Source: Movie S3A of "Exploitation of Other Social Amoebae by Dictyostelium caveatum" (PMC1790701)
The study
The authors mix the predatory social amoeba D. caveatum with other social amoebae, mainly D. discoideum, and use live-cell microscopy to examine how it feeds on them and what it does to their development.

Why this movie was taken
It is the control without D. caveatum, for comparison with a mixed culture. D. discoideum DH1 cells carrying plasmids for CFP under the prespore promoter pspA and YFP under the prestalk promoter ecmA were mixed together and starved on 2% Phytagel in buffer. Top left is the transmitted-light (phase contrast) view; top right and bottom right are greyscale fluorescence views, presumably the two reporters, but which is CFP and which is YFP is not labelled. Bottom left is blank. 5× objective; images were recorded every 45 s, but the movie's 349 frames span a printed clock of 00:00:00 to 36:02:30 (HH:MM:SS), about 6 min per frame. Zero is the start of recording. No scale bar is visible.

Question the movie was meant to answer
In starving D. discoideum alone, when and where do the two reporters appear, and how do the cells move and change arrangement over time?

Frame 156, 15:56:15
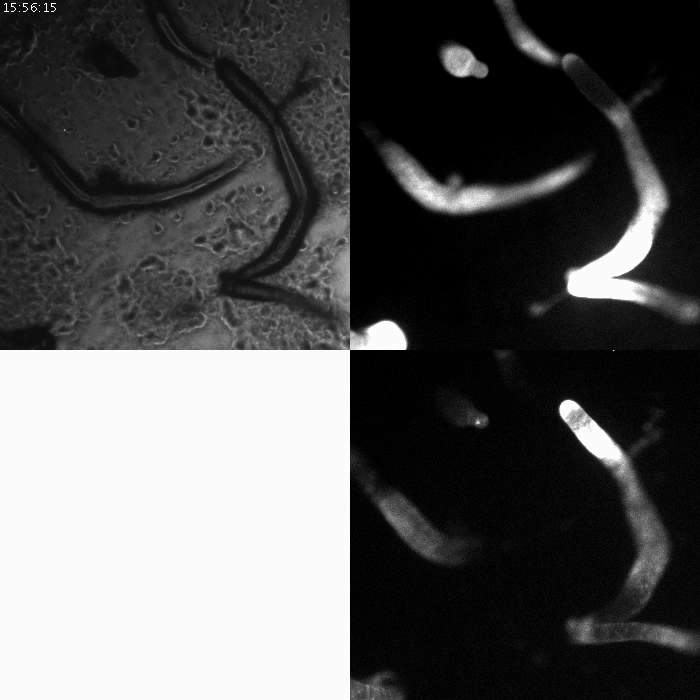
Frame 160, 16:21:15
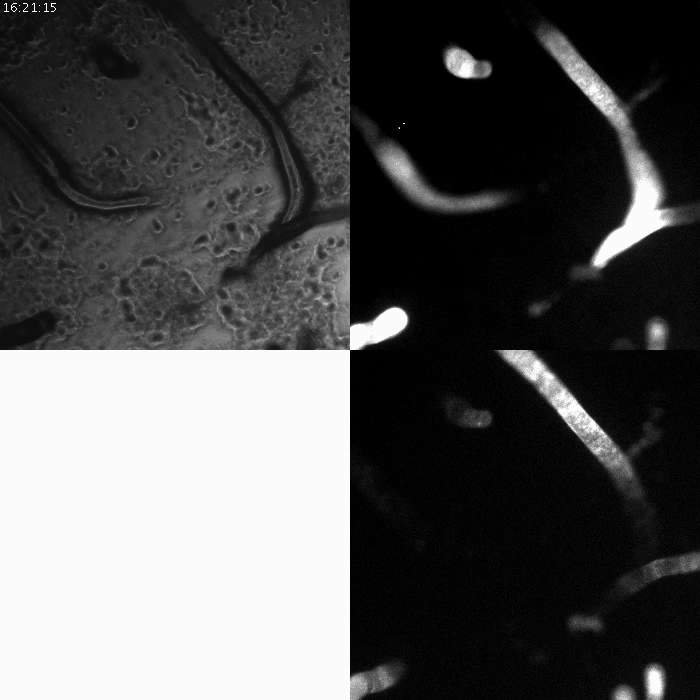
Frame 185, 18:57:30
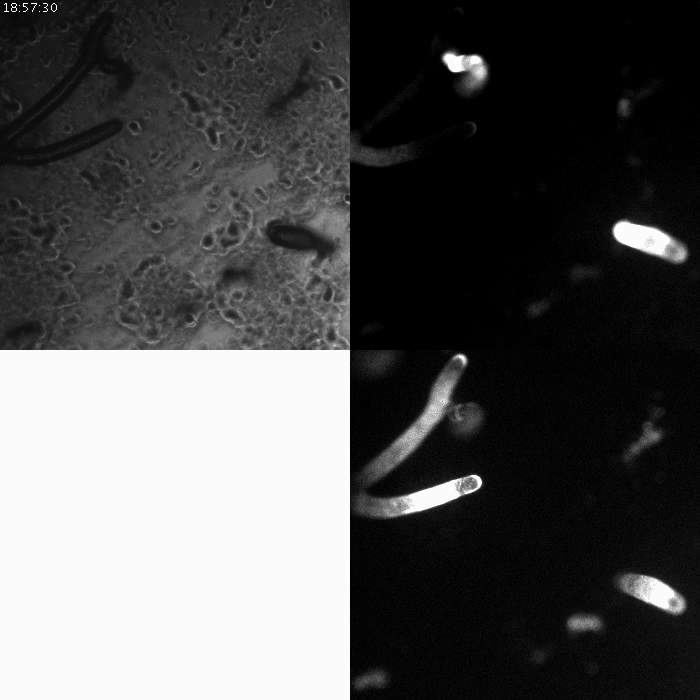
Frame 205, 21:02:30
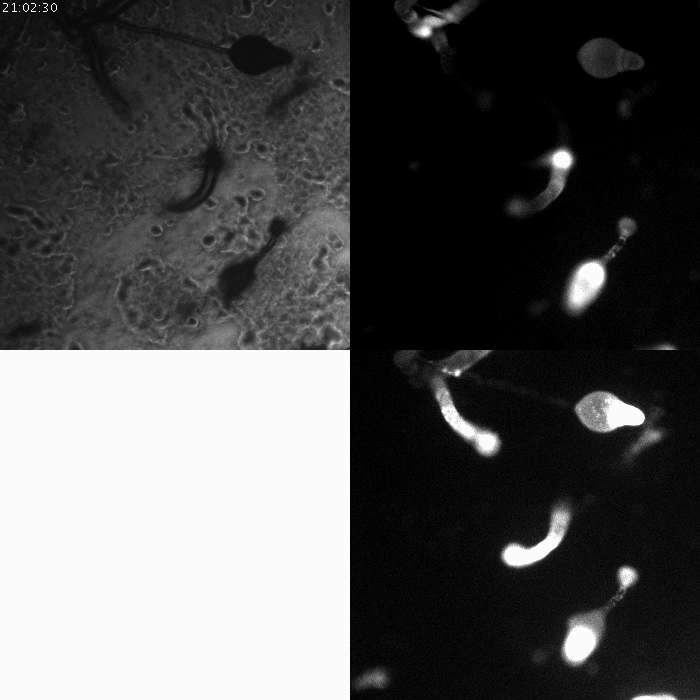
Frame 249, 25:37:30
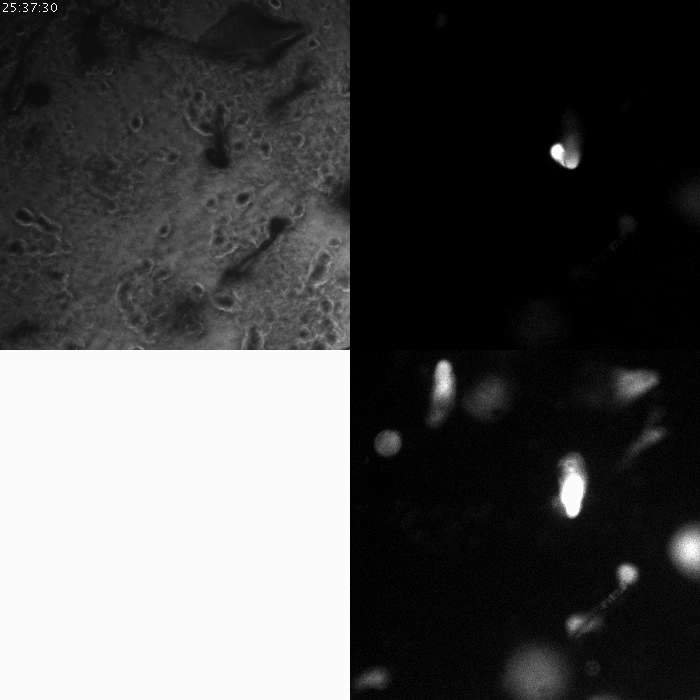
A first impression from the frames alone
A prespore-poor slug cuts into another slug's rear and appears to keep a piece of its prespore tissue. Frames show the second slug with little pspA signal meeting the passing slug's tail. By 20:25 (frame 199) a compact pspA-bright piece sits at the crossing, separated from the departing slug. By 21:02 the piece is the rear of the second slug, and its horizontal tail streak still marks the first slug's path. Established: slugs have a sheath and can fuse or split, and cell-type proportions are regulated. Inference: prespore cells changed owner at a collision, so contact may redistribute prespore cells between bodies, within one species and without a predator. Alternative: the second slug's own prespore cells arrive from behind and supply most of the signal.

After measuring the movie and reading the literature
Crossing slug takes another slug's tail end
In one encounter, a slime-mould slug crossed the tail of another, and a lump of the first slug's spore-forming tissue stopped at the crossing and became continuous with the second slug's rear, without being seen to spread through its body.

What could not be tested comes first. No cells were tracked, the two slugs were not separately labelled, and a signal budget fails because the first slug leaves the field, both reporters brighten together and pixels saturate. The claim is therefore about one event and about where tissue went, not about cause or cell number.

Slugs of Dictyostelium carry prestalk cells in front and prespore cells behind. Here one slug travels straight across, and a second, poor in pspA, comes down and meets its rear. The first slug's pspA rear edge advances to frame 197 and stops when the second slug's front arrives at 198. By 199-200 an isolated pspA lump lies at the crossing.

Two tests support transfer. First, the slug does not normally leave such lumps: at five of five earlier positions only 1-9 grey levels remained after the rear had passed, against 40-43 in the window overlapping the crossing. Second, the lump is not simply the second slug's own rear: at 198-199 there is almost no pspA just above it, and the slug's own weak band arrives only at 202-203. The later bright rear is probably a mixture.

Other measurements limit the meaning. The pspA/ecmA ratio of the whole second slug rises from 0.12-0.18 to 0.26-0.51, but only because of the crossing region: elsewhere in its body it stays about 0.1-0.2. So no redistribution through the slug is shown. A bright end remains for about eight hours, but at culmination most detectable pspA stays at the base. Use as spores is not shown.

Does it repeat? In this movie, clear tail capture occurs in one of two slug-slug contacts looked at; the other is unclear. One mound touched by a slug drains into it. Three contacts with debris or stalks show no visible pickup. S2A has one similar crossing that a single saturated label cannot settle, and its aftermath is probably visible, without comment, in Fig 2A. S3B was not testable in the frames sampled.

The passages read in the source, with Figs 2 and 3, do not report it. The nearest opened paper, PMC2726288, shows prespore rears dropped by mutant slugs, without takeover. Grafting of tips, cited in the source, makes takeover expected. What is left as new is a single spontaneous, reporter-labelled example: a sound observation of modest reach.

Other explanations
(a) Slug 2's own prespore rear as sole source: about 7%. Pspa gap above the lump at 198-199. As a later contributor it is real: own pspA is 26-42k at 197 and merges at 202-203, so the mature bright rear is probably a mixture.
(b) Tail dropped by slug 1 for its own reasons, then run over: about 10%. Against: 5 of 5 earlier positions keep 1-9 grey levels. For: only one crossing; slug 1 was at its tapering end; 'cut' and 'dropped at an obstacle' cannot be separated at about 6 min per frame.
(c) Focus, overlap, bleed-through or display: under 3% for the lump existing, since phase shows a dark mass and the lump persists in one channel with a different shape from ecmA. For the later brightening, optics, compaction and saturation are the leading cause.
(d) New pspA expression in slug 2: under 5%; the lump is there within one frame of contact.

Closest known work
Nearest opened: PMC2726288 (passages). Slugs lacking DIF break up, and the immobile prespore rear forms a new tip and fruits. Same: a prespore rear is left behind by the front. Differs: mutant, no second slug, the piece is not taken over.
PMC4627915 (passages): chimeric slugs made by mixing cells before development; keyword searches for merging, encounters or shedding found nothing relevant.
PMC3488011 (passages): tip as organiser and multiple tips under caffeine, pspA and ecmA levels; no meeting of slugs.
PMC12088058 (passages): slug tracking for phototaxis; passages returned do not treat merging.
PMC1790701, the source: cites that grafted tips induce slugs in an aggregate, so takeover by a foreign tip is expected.
Left as new: one spontaneous, reporter-labelled tail transfer between two slugs of the same culture. From memory and untested: Raper 1940 grafting, Foster 2002 chimeras, tail-sloughing work; much of the classic literature is not in the open collection.

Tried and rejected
Total pspA budget (the first reader's test): undecidable, slug 1 exits, saturation, shared brightening. First kymograph and strip spoiled by RGB handling, and the sums in a check are three times too high; not used. Spread of captured cells through slug 2: not supported, ratio outside the band unchanged. Captured cells becoming spores: not supported, most detectable pspA at the base. S2A as a repeat: the dim tail beyond the crossing is gone by 302 and the bright slug's end rounds up, but it may just have been pulled through. Other contacts: an ecmA-bright slug meets a pspA-rich one at 183-193, outcome unclear; slugs touching debris or stalks at 153-165, 227-229 and 262-279 show no visible pickup. In a check the null window starting at x 186 overlaps the lump, so it is counted as the crossing, not as a control.

